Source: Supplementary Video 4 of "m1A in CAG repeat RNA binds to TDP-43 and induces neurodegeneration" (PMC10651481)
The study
The authors ask whether N1-methyladenosine (m1A), a methylated form of adenosine, occurs in CAG repeat RNA, and whether it affects the RNA-binding protein TDP-43, in cells, animals and purified systems.

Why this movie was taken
It is one of four matching movies of purified protein in vitro (no cells): without RNA, or with synthetic (CAG)7 RNA carrying 0, 1 or 3 m1A. The shared caption does not say which is which; from the text, this file should be the RNA with 3 m1A. Green is recombinant TDP-43 fused to eGFP (50 µM); the RNA is not labelled. Droplets were induced in buffer with 10% dextran as a crowding agent and imaged on a coverslip by confocal microscopy (100x oil objective). Single panel. There is no clock or scale bar in the frames shown; frame interval and scale are not stated for the movie. The file repeats frames (503, about 36 distinct).

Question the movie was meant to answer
With this RNA present, how do TDP-43 droplets behave over time, and what happens if they meet?

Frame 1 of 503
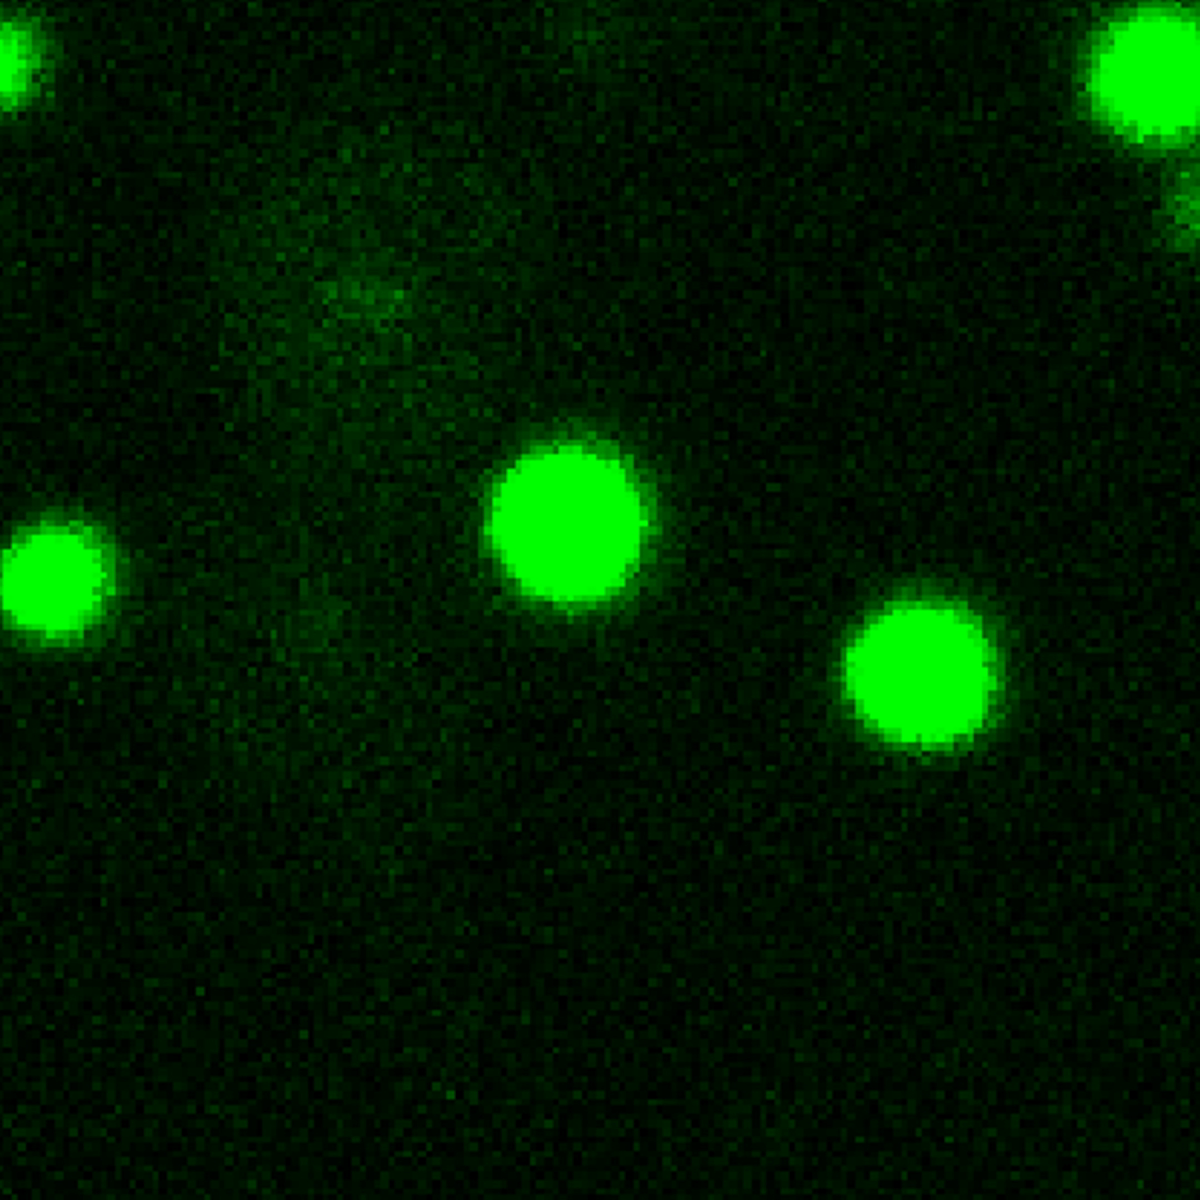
TDP-43-eGFP has already separated into a dense phase and a dilute one: discrete droplets are far brighter than the dim surrounding solution. TDP-43 is an RNA-binding protein with two RNA-recognition motifs and a disordered, low-complexity C-terminal tail. From other work, weak, multivalent contacts between these tails, including a short helical segment, drive condensation, and neutral crowders such as dextran promote it [PMC12930980]. RNA can loosen or reinforce that network, depending on its sequence, structure and amount. Here the unlabelled partner should be (CAG)7 carrying three m1A. This methyl group blocks adenosine's Watson-Crick face and adds positive charge, so it could alter RNA folding or protein binding; the movie cannot show where the RNA is.

The test is mechanical. Liquid droplets that make real contact should merge and round up under surface tension, whereas gel-like ones should keep their outlines, whether they stick together or part again.

For now, the two central droplets are separate, nearly round and similar in size, with others near the edges of the field. Roundness suggests surface tension shaped them while they were fluid, but a droplet that gelled later could stay round. The signal is saturated, so internal structure is hidden. Faint hazy patches are probably droplets outside the focal plane.

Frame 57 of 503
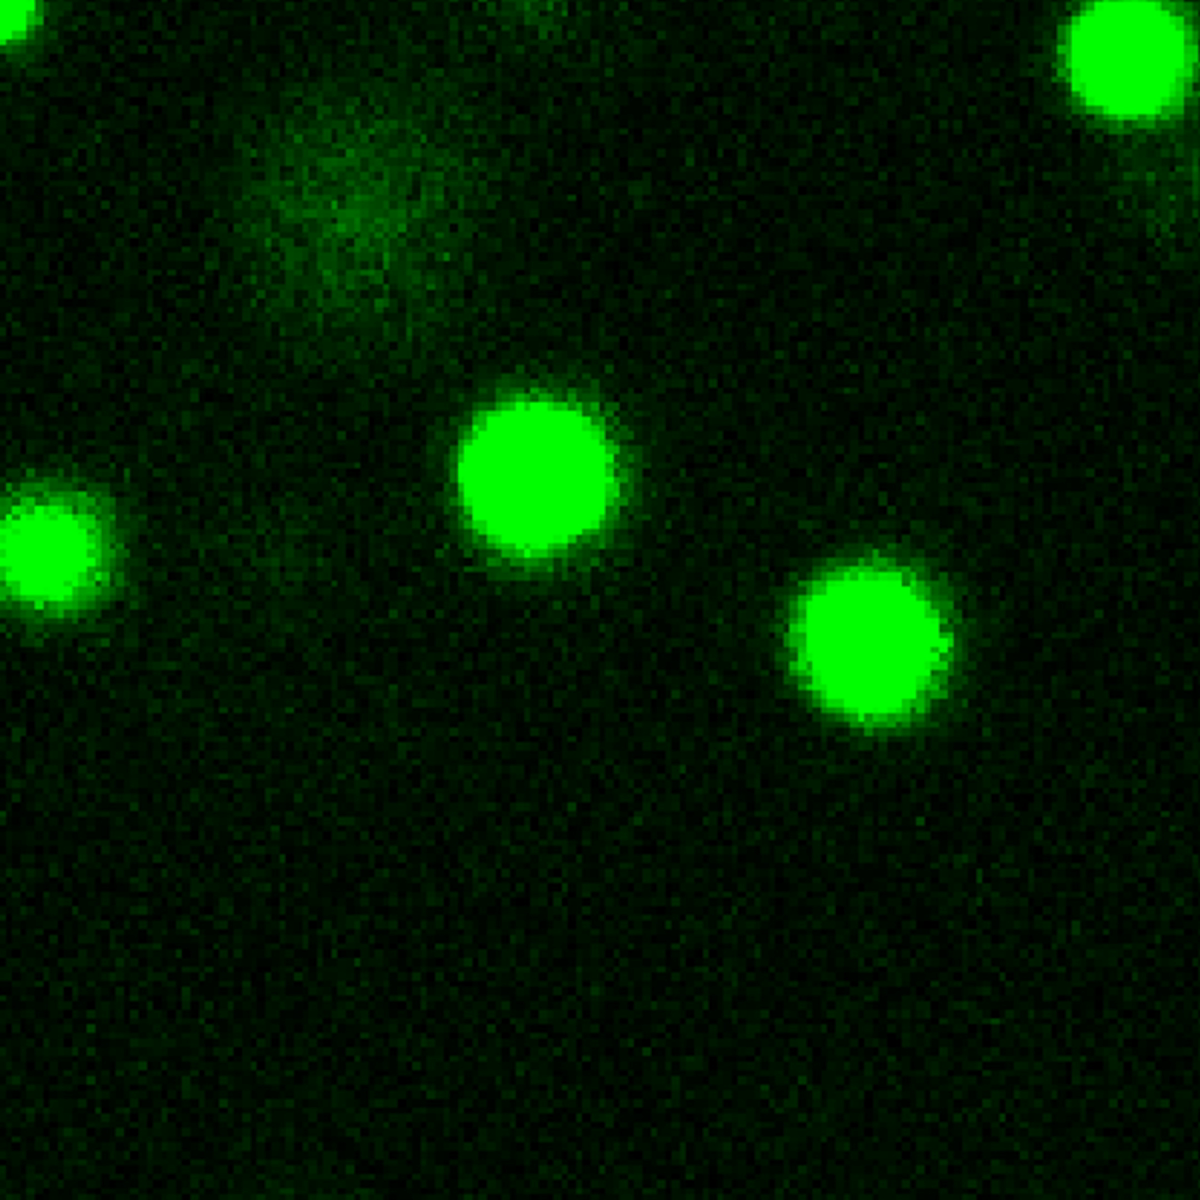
The TDP-43-eGFP droplets are still free in solution and have not yet met, so their ability to fuse remains untested. They shift back and forth, partly together, as a flow or stage drift would produce. They also move somewhat independently, which fits Brownian motion of suspended droplets and argues against firm attachment to the glass. The gap between the central pair only fluctuates, with no sustained approach, and both stay round with no lasting change in size. That gives no sign of appreciable growth from the dilute phase, or of Ostwald ripening, in which one droplet would gain protein as another loses it.

The hazy signal beyond the left droplet of the central pair has become brighter and more concentrated, while a fainter patch below it has faded. These are probably droplets moving toward and away from the focal plane. New condensation is less likely, since the brightening patch was already present as a broad blur. If it keeps approaching focus, it could become another collision partner.

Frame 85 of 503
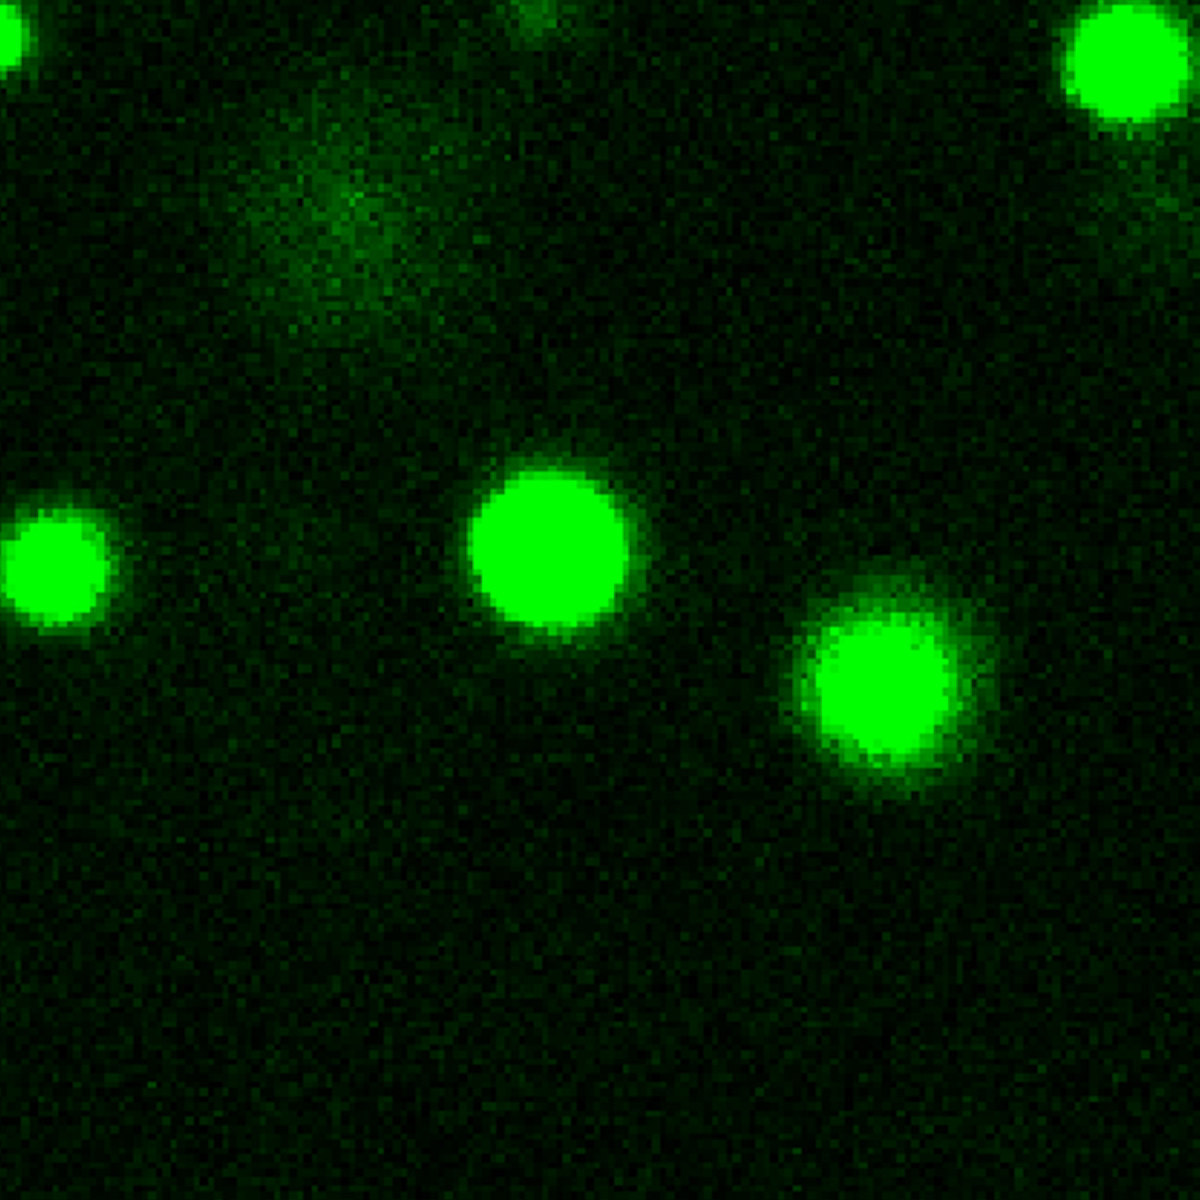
The TDP-43-eGFP droplets are still drifting separately, and much of their motion is shared, which points to movement of the surrounding solution with Brownian jitter on top. The central pair, the left-edge droplet and the hazy out-of-focus droplet first shift the same way and then move less alike. By the end the left droplet of the pair has moved nearly half its diameter and its partner about a quarter, while the droplet at the far upper right hardly shifts, so stage drift alone cannot explain the motion. The right central droplet's rim softens while that of the droplet at the left edge sharpens. Such opposite changes suggest that droplets move independently in depth, rather than a shift of the whole focal plane or a loss of protein.

The central pair narrows its gap and then partly reopens it, with no contact and no sign of attraction. The left droplet's brief slight elongation is probably motion during the scan, not deformation, and it is round again now.

The hazy patch beyond the pair is no closer to focus, so its earlier brightening was probably only a fluctuation. Fluidity remains untested.

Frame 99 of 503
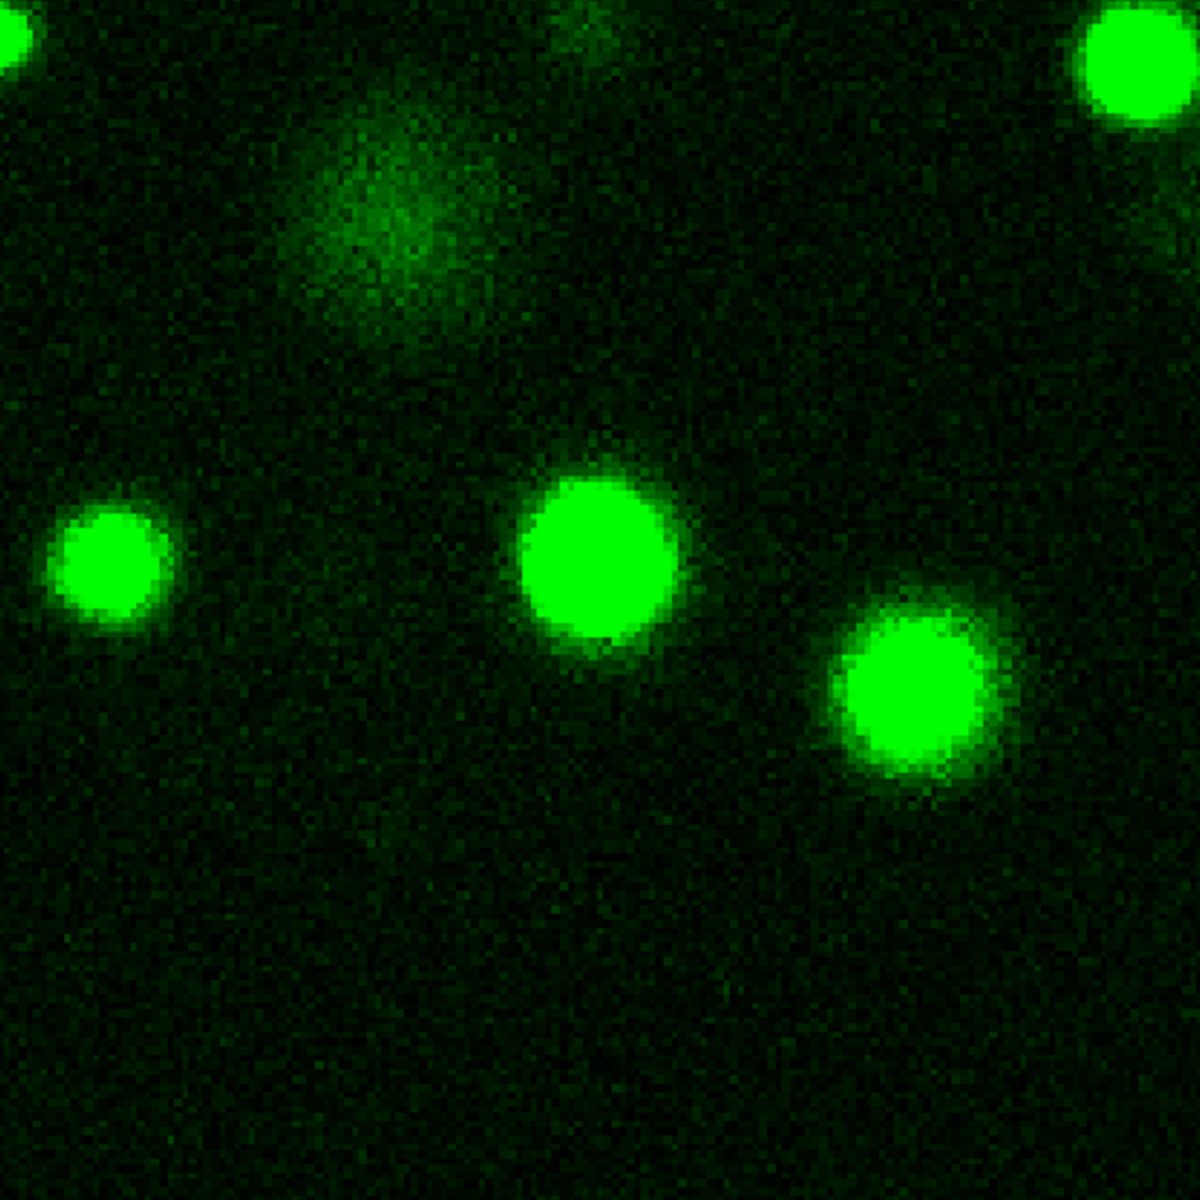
The suspended TDP-43-eGFP droplets are carried mostly in one direction in this interval, which points again to flow of the surrounding solution on top of Brownian jitter. The left-edge droplet, the central pair and the hazy out-of-focus droplet all shift the same way, by roughly a fifth to nearly half a droplet diameter. The two droplets in the upper corners move much less, so stage drift alone does not explain it. Those two may lie nearer the coverslip, where fluid moves more slowly, or be loosely attached to it. Such uneven flow, as well as Brownian motion, can make neighbouring droplets move by different amounts.

The central pair comes slightly closer because the left droplet travels farther than its partner, but about one diameter of dilute phase still separates them. The change is within their earlier fluctuations and gives no evidence of attraction. Droplet sizes are essentially unchanged, and fusion remains untested.

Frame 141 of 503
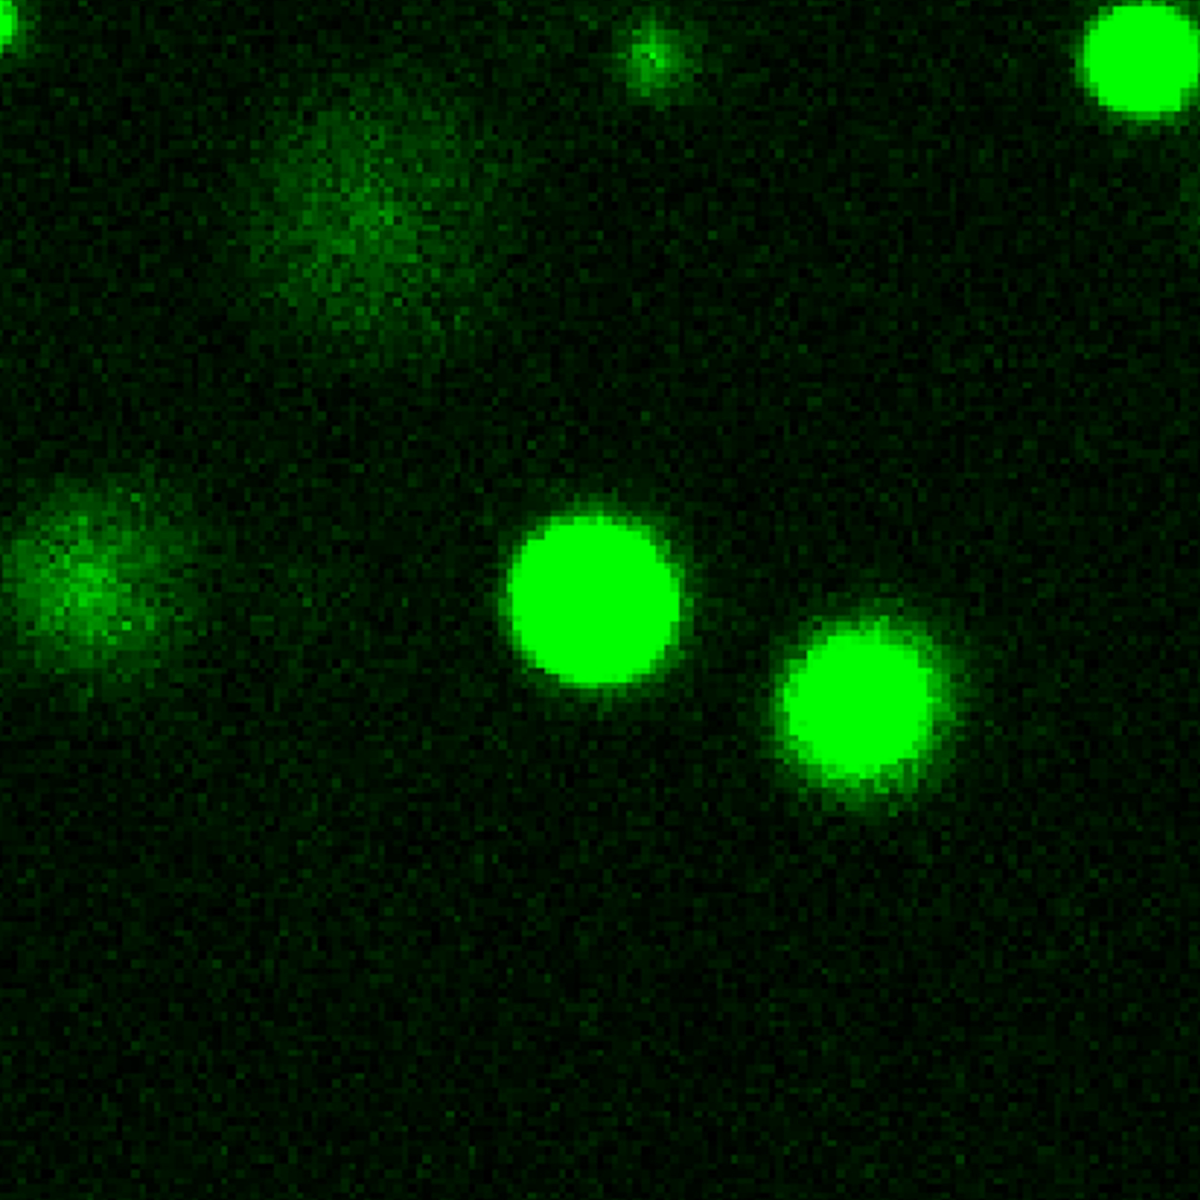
The central pair of TDP-43-eGFP droplets is drawing closer, with the gap shrinking from about 1.1 to about 0.7 of a droplet diameter. Most of the narrowing comes early and then levels off, and the right droplet makes most of the approach. Diffusion plus uneven flow is enough to explain this. Attraction is not needed, since dilute phase still separates the two and neither bulges toward the other. The right droplet's softer rim suggests its equator lies off the focal plane, so the true separation may be larger than it looks.

The left-edge droplet blurs and dims step by step while the upper-right one stays sharp, so it is probably moving out of focus rather than dissolving. Its light spreads wider as it fades, as defocus predicts. The left central droplet's slightly larger, crisper outline likewise probably means its equator has entered the focal plane, not that it has recruited protein. Fusion remains untested.

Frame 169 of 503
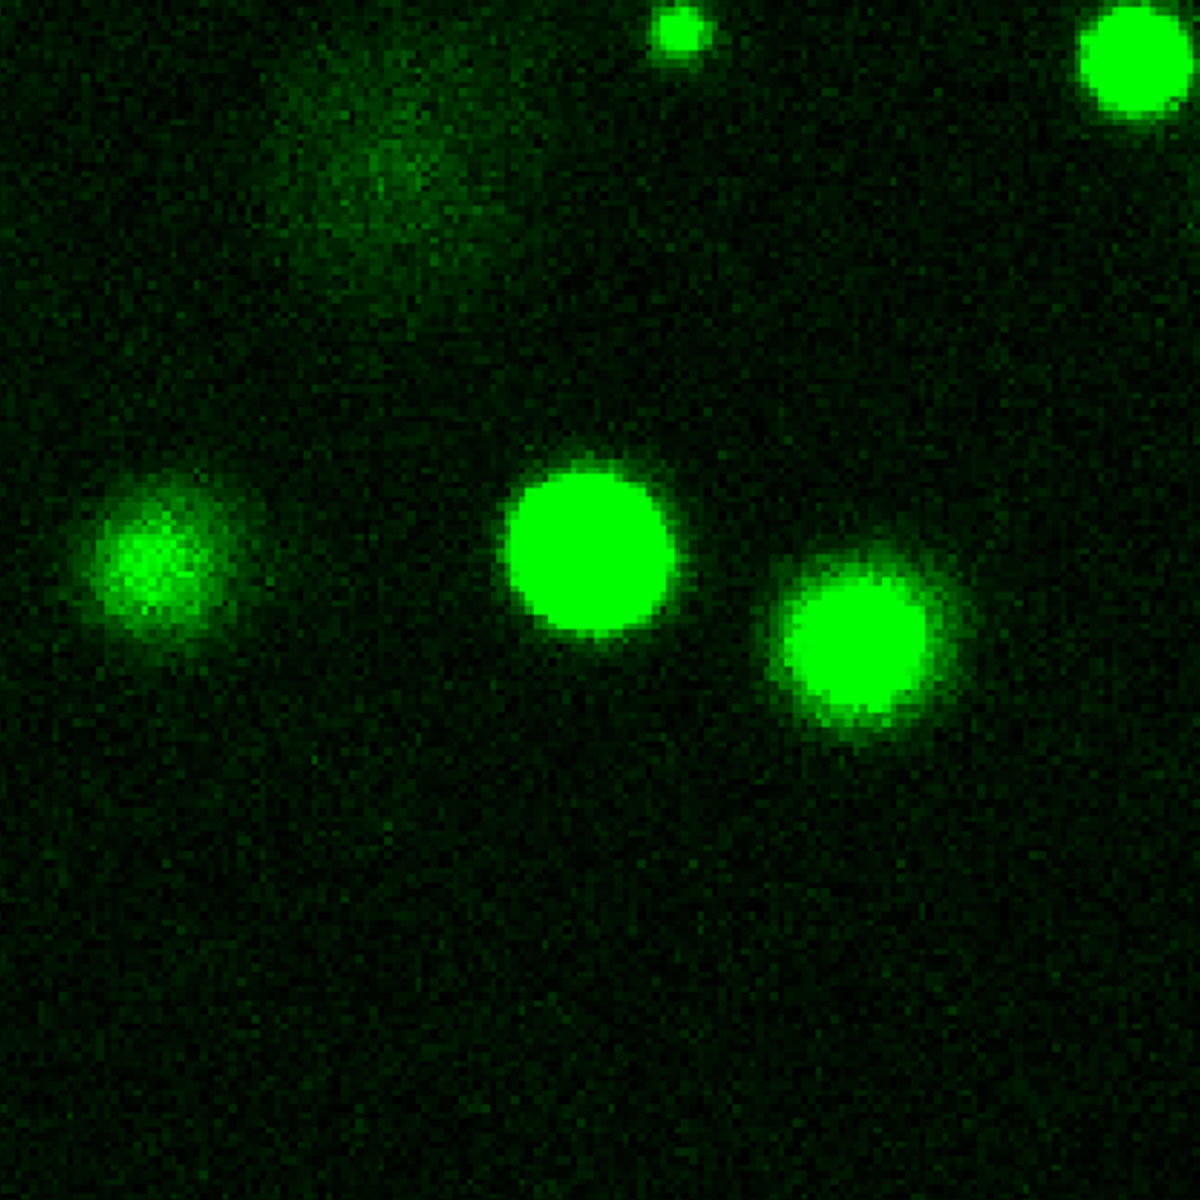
The suspended TDP-43-eGFP droplets keep drifting and changing depth, but the central pair does not close in further. Both droplets move the same way by about a third of a diameter, leaving about 0.7 of a diameter of dilute phase between them. Shared flow can carry a pair like this without bringing its members together, so the earlier approach has at least paused. The right droplet's bright core shrinks slightly inside its soft rim, probably because its equator is moving farther from the focal plane.

The left-edge droplet becomes brighter and more compact again, which supports the earlier reading that it had defocused rather than dissolved. It also moves toward the central pair, though a wide gap remains. The small droplet near the upper edge sharpens abruptly late in the interval; it was already there as a blur, so it probably entered focus rather than newly condensed. With no contact yet, fluidity remains untested.

